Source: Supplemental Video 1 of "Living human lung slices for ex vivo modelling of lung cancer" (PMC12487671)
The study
The authors prepare precision-cut slices of living human lung, from tumours and from non-tumour tissue of lung cancer patients (lung filled with 1% low-melting agarose, then cut on a vibratome), and set them up as culture models of lung cancer. In one model, a human lung cancer cell line is added to non-tumour ("healthy") slices.

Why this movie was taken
It is part of the description of the cell-seeded model. A549 cells stably expressing GFP (green) were placed on top of a healthy slice, allowed to settle, and filmed live. Red is not defined for this movie; in sister images of the same model it is lung tissue autofluorescence. Single panel, Keyence BZ-X800-series fluorescence microscope (named BZ-X810 in the methods) with stage-top incubator, over 24 h; 39 frames, interval not stated (about 38 min if they span the whole period evenly). No clock or scale bar is visible in the first and last frames. The paper does not identify individual tissue structures in this field. Cells may be added dispersed or as spheroids; the legend says only that cells were seeded.

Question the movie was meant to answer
How do the added tumour cells behave on the lung slice during a day of culture?

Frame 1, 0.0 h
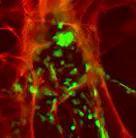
The system is a co-culture of tumour cells and living human lung. A549 cells, a KRAS-mutant lung adenocarcinoma line, carry GFP and sit on a slice of non-tumour lung whose own signal is probably autofluorescence, much of it from elastin and collagen. In the intact organ, those fibres let the walls between airspaces stretch and recoil. Here, thick fibrous bands and finer strands border dark spaces, probably airspaces that may still hold agarose, though the exact structures are not identified.

For a seeded carcinoma cell, the slice offers adhesive matrix to grip through integrins, edges that can guide crawling, and gaps that offer little foothold. The movie asks whether the cells stay put, migrate, cluster, divide or enter the tissue over a day.

The A549 population is already mixed. One compact, intensely GFP-positive mass lies in the recess between two bands. It is only about three to four small-cell widths across, so it probably holds some ten or more cells if it is also rounded in depth; it could have been seeded as a clump or have formed by cell-cell adhesion during settling. Around it are small rounded cells, probably loosely attached, and elongated ones, several aligned along strands and band edges, which suggests that some have already adhered and spread. Blurred cells probably lie at other depths, so the surface is uneven; one frame cannot distinguish resting on tissue from invading it.

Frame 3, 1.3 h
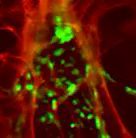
The A549 cells are actively reorganising on a scaffold that holds still: the fibrous bands keep their positions, so the cells' shifts are not stage drift. The large mass has moved by about one small-cell width deeper into its recess, toward the arched strand. A small cell on that side crossed the arch at the same time, by 0.6 h, while the cell on the mass's open side shifted slightly the opposite way, so neighbours respond differently to the same surroundings. The mass's smooth outline has become lobed, and a cell at its edge now reaches along the neighbouring strand. Probably its outer cells grip matrix and pull the group by actomyosin contraction, though settling or the slight loss of focus after the first frame could contribute.

Elsewhere cells lengthen and shorten, as in crawling. The thin GFP-positive bridge across the neighbouring dark space parted by 0.6 h, and its ends drew back into two thicker bodies. This favours a cell protrusion, perhaps a tether between two cells, although a fine fibre that snapped beneath them is not excluded. Cells on the oblique strand have gathered into a tighter, brighter group, suggesting that cell-cell adhesion competes with spreading. No division or tissue entry can be identified.

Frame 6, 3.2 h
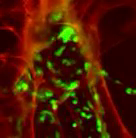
The A549 cells are now finding one another and the tissue edges. Beyond the left-hand band, two separate rounded cells closed their gap steadily, touched by 2.5 h and now form a compact cluster. Because they started apart, this is aggregation rather than division, probably secured by E-cadherin junctions, which A549 cells can form. Loose cells inside the central dark space join into a curved chain with the group on the oblique strand, while one shifts outward to the left band. The cell below the large mass stretches toward it, so it is polarising after its earlier rest.

The mass itself is not simply consolidating: it put out lobes by 2.5 h, and a rounded cell now sits at its side against the band. The satellite above has moved away, becoming broader and dimmer through spreading or a change of depth. Across the right-hand gap, a tapered cell drew its body back to the band, leaving a small GFP-positive piece ahead, either a thinly tethered tip or a shed fragment.

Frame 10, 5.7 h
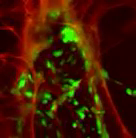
The A549 cells are trading partners and settling along tissue edges, so contacts made within the central space are proving reversible. The curved chain broke up by 4.4 h while its neighbours consolidated along the oblique strand, where the group now ends in pointed protrusions. The lower half of that strand lost its sharp, straight outline over the same hours while the thick bands stayed fixed; cells may be bending it, or it may have shifted in depth. Nearby, a touching pair separated: one cell joined the blurred group beside the left band and the other stayed put. Traction on matrix probably outcompetes weak cell-cell junctions here.

One cell appears to have crossed the left band, emerging beyond it as a protrusion at 4.4 h and rounding up clear of it by 5.7 h; whether it passed over or under is unclear. The compact cluster above it has lengthened along the band, so aggregation did not stop spreading.

The large mass has taken in its side cell and pressed against the right-hand band, where elongated cells have lined the edge farther down since 3.8 h. The cell below the mass turned sideways, so its earlier stretch did not lead to joining. Across the right-hand gap, a fine line now runs from the band cell through the isolated piece, favouring a tether over a shed fragment.

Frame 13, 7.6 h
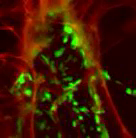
The large A549 mass has begun to spread as a group, its adhesion to the band now apparently winning over its internal cohesion. It was still compact at 6.3 h but had opened into lobes by 6.9 h. By 7.6 h one part holds the recess, another extends down along the right-hand band, and a small body stands apart on the airspace side. The earlier pressing against the band was therefore probably a prelude to spreading. Integrin grip and actomyosin traction could pull the outer cells along the matrix, loosening cadherin contacts. Some cells may also have left the focal plane.

The same loosening shows elsewhere. Near the left edge of the central space, a touching pair stretched out and then parted, the leading cell reaching toward the band; neither rounded up, which argues against division. The cluster below the oblique strand broke into rounded and elongated pieces. Contact is still being made too: beyond the left band, the compact cluster now bridges to its slender neighbour.

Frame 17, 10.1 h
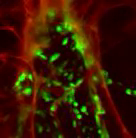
The large A549 mass is completing its shift from compact clump to a layer along the tissue edge. From 8.8 h its middle part flattened down the right-hand band and met elongated cells that had lined that edge since 3.8 h, so the nearly continuous strip is built from both. The portion in the recess loosened into separate bodies by 10.1 h. Cells gripping the band have probably traded cell-cell contact for matrix contact. The small body on the airspace side stayed apart.

Near the left band, the leading cell shortened and met a cell there that brightened as it sharpened, probably rising into focus. Its former partner faded, more likely a change of depth than death. An oval neighbour crawled steadily toward the pair, lengthening. Beyond the band, the bridged cluster now curves around a dark centre to its rounded neighbour.

At the right-hand gap, the tapered cell became two unequal rounded bodies as the tether faded. Division is possible, but no single rounded stage was caught. Below the oblique strand an elongated cell drew itself into a compact body by 9.5 h but kept a thin tail, which suits partial loss of grip at least as well as mitotic rounding.

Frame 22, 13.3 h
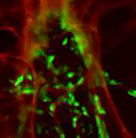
The A549 population has moved further from rounded to spread, so matrix contact increasingly sets its shape. The loose bodies left in the recess gathered from 10.7 h and by 12.0 h lay flattened on its right side, joining the strip down the right-hand band, which has become broader and dimmer. Its cells have probably thinned, though some may have gone deeper. The isolated airspace body barely moved, perhaps for lack of foothold.

Beyond the left band, the curved cluster opened from about 12.0 h: its rounded cell stretched toward the band while fine protrusions reached outward. Below the oblique strand, a round cell moved onto an oblong neighbour and touched it by 12.0 h; they had been apart, so this is aggregation. Beside them, the compact tailed body resolved into two unequal, touching lobes by 12.0 h, which could be a division or two overlapping cells drawing apart. At the right-hand gap, one of the two bodies sent a tapered protrusion along the former tether's path; this shows recovery but does not settle whether they arose by division.

The oval cell halted short of the left-band pair and grew a foot toward tissue below, probably repolarising to a better anchorage. The lower half of the oblique strand now reads as a curved hook while the thick bands keep their places, so fine tissue may be yielding to the cells.

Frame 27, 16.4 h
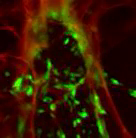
The A549 cells are now moving and linking mainly along tissue supports. The oval cell confirms the repolarisation inferred at 13.3 h: its foot lengthened into a thin neck by 15.8 h, and by 16.4 h its body had slimmed as GFP filled the lower part, next to tissue by the left band. The summed GFP of upper and lower parts stayed nearly constant, which favours one cell shifting its contents. A thin process tying it to the left-band cells at 13.9-14.5 h was gone by 16.4 h, as expected if its rear attachment let go. Actomyosin contraction behind a newly anchored front probably drives this transfer. The right-hand gap cell likewise advanced into its protrusion, away from its band neighbour.

On the oblique strand, separate bodies spread into a nearly continuous branched chain, so matrix guidance can restore contacts lost earlier. In the recess, GFP cleared from the upper right edge and strengthened along the arch, suggesting redistribution, though focus may contribute.

Spreading remains reversible: beyond the left band, an elongated cell shortened and rounded by 15.2 h, while its upper neighbour later reached toward the band. Below the strand, the two lobes merged with a dim neighbour into a clump. The round and oblong cells beside it changed from end-to-end to two side-by-side lobes; because they met as separate cells, this is not a division.

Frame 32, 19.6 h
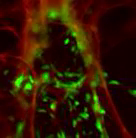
The A549 cells are completing moves begun earlier and lining up along tissue edges. The oval cell finished its transfer: its upper part drained and withdrew from 17.1 h, and by 18.3 h its GFP was concentrated in a compact body on tissue beside the left band, with little change since. Rear detachment and contraction toward the new anchorage probably drove this; a dim body left above may be a second cell or shed material.

On the oblique strand, the downward branch shortened as the chain became a smooth curved strip by 18.9 h. Above it, separate bodies formed a parallel line, suggesting that cells follow both borders of a small gap.

Local gathering continues too. Beyond the left band, the rounded cell moved closer to its neighbours, while GFP in the arch condensed into a brighter focus, though depth may contribute. Below the strand, one cell of the touching pair dimmed and extended toward the adjoining clump, exchanging one partner for another. Between strand and right-hand band, an oval cell appeared within one interval at 17.7 h and then stayed put; it probably came into focus or settled from above rather than crawling in. The right-hand gap cell thinned into a spindle, still without clear contact with its outer neighbour.

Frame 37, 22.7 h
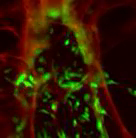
The A549 cells keep remodelling local contacts while staying mostly on tissue edges, but at a calmer pace: GFP is now redistributed between frames at about half the rate of the first three hours, as expected of cells that have spread and anchored. On the oblique strand, the two parallel rows joined at their left end by 22.7 h, curling round the small gap; the lower row thickened as its arms shortened or dimmed. Contraction along shared junctions and matrix could gather cells this way.

Beside the left band, one dim body resolved into two from 20.8 h, one staying on tissue and the other moving into the dark space. Separation of overlapping cells is as likely as division. The dim body left above the oval cell shifted steadily toward the band, favouring a second cell over debris, though drift is possible.

Beyond the band, the rounded cell re-spread from 21.5 h, again showing that rounding is reversible. The right-hand gap cell pulled its body back toward the band, keeping a thin tip outward, so its outward advance has partly reversed. The isolated airspace body still holds its place.

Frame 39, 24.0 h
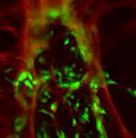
The A549 cells end the day still remodelling their contacts, so the population has not reached a fixed arrangement. On the oblique strand, the loop joined at 22.7 h partly opens: the upper row breaks into separate bodies, while its left corner extends an arm away from the lower strip, which pulls into a brighter mass at its far end. Contraction that gathers some cells probably strains weaker junctions elsewhere.

Beside the left band, the dim body above the oval cell comes down next to it while the oval cell flattens, which weakens the debris reading. Farther down, beyond this band, two dim bodies close into one broad cluster. The cell between strand and right-hand band, which appeared abruptly at 17.7 h and hardly moved afterwards, is gone by 24.0 h; so sudden an arrival and exit fits a loosely held cell detaching or a change of depth, not crawling.

Over 24 h, the cells adhered, spread along tissue edges and repeatedly exchanged neighbours, at roughly half the early pace by the end. The thick bands held still while part of the oblique strand lost its original course. Neither division nor tissue invasion was demonstrated.

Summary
GFP-expressing A549 carcinoma cells share a living lung slice whose thick fibrous bands stay in place for 24 h, so cell shifts are not stage drift. Fine tissue is less fixed: the lower half of the oblique strand blurred from 4.4 h and looked hooked by 13.3 h, through cell traction or a change of depth. At 0.0 h the tumour cells form one compact mass, three to four small cells across, plus scattered rounded and elongated cells. By 5.7 h the mass has pressed against the right-hand band. It opens into lobes from 6.9 h and by 10.1 h has joined cells already lining that band in a strip, later broader and dimmer. Cell-matrix adhesion probably overcame cell-cell cohesion there, with actomyosin supplying traction.

Single cells extend, retract, round up and re-spread. Between 13.3 and 18.3 h the oval cell grew a foot, moved its contents into it and withdrew its rear; its total GFP stayed nearly constant, which supports this one-cell reading. Contacts also turn over: the central chain broke up by 4.4 h, while cells on the oblique strand formed a continuous strip by 18.9 h and a loop at 22.7 h that partly opened by 24.0 h. The upper central dark space, probably airspace, lost most of its cells between about 15 and 20 h as tissue edges stayed occupied; a few reached its lower part again by 24.0 h.

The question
The added tumour cells stay motile, spread along tissue edges, and repeatedly join and leave clusters throughout the day, but slow down: GFP is redistributed between late frames at about half the rate of the first three hours. The movie answers the question partly. Spreading of the mass is clear across 0.0, 5.7 and 10.1 h. Edge-associated migration and re-linking show at 13.3–19.6 h, and continued rearrangement at 22.7–24.0 h. Aggregation is clear when two separate cells meet at 2.5 h.

The movie does not show whether cells enter the tissue, because dimming and blur could reflect depth or focus. Division and death are also unresolved at this interval and resolution. One field without a scale bar gives no general rates.

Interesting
First, the mass spread over tissue much as a droplet wets a surface, suggesting that adhesion and cohesion set whether clumps disperse. Breast carcinoma spheroids show such wetting on fibronectin and collagen I but not on laminin (PMC12442610). The spreading here is clear; the mechanism is a guess. Blocking β1-integrin or E-cadherin, with z-stacks, would test it.

Second, the upper airspace largely emptied, yet one small body held its place from about 10 h. The others may have found footholds while this one lacked traction, sat on agarose or was dying, although it was still bright late in the day, which argues against early lysis. I am moderately sure of the clearing, since focus could contribute, but unsure of the cause. A viability dye, agarose labelling and confocal tracking would help.

Third, no division was proven over a day, although untreated A549 cells in culture have been measured to double in about 24 h (PMC7781920). Two events remain possible: the gap cell that became two unequal bodies by 10.1 h, and a compact body below the strand that resolved into two lobes at 12.0 h. Another two-lobed shape there came from separate cells meeting. The slice may slow cycling, or divisions may have been missed; my confidence is low. A FUCCI reporter with H2B imaged every 5–10 min, compared with cells on plastic, would distinguish these.

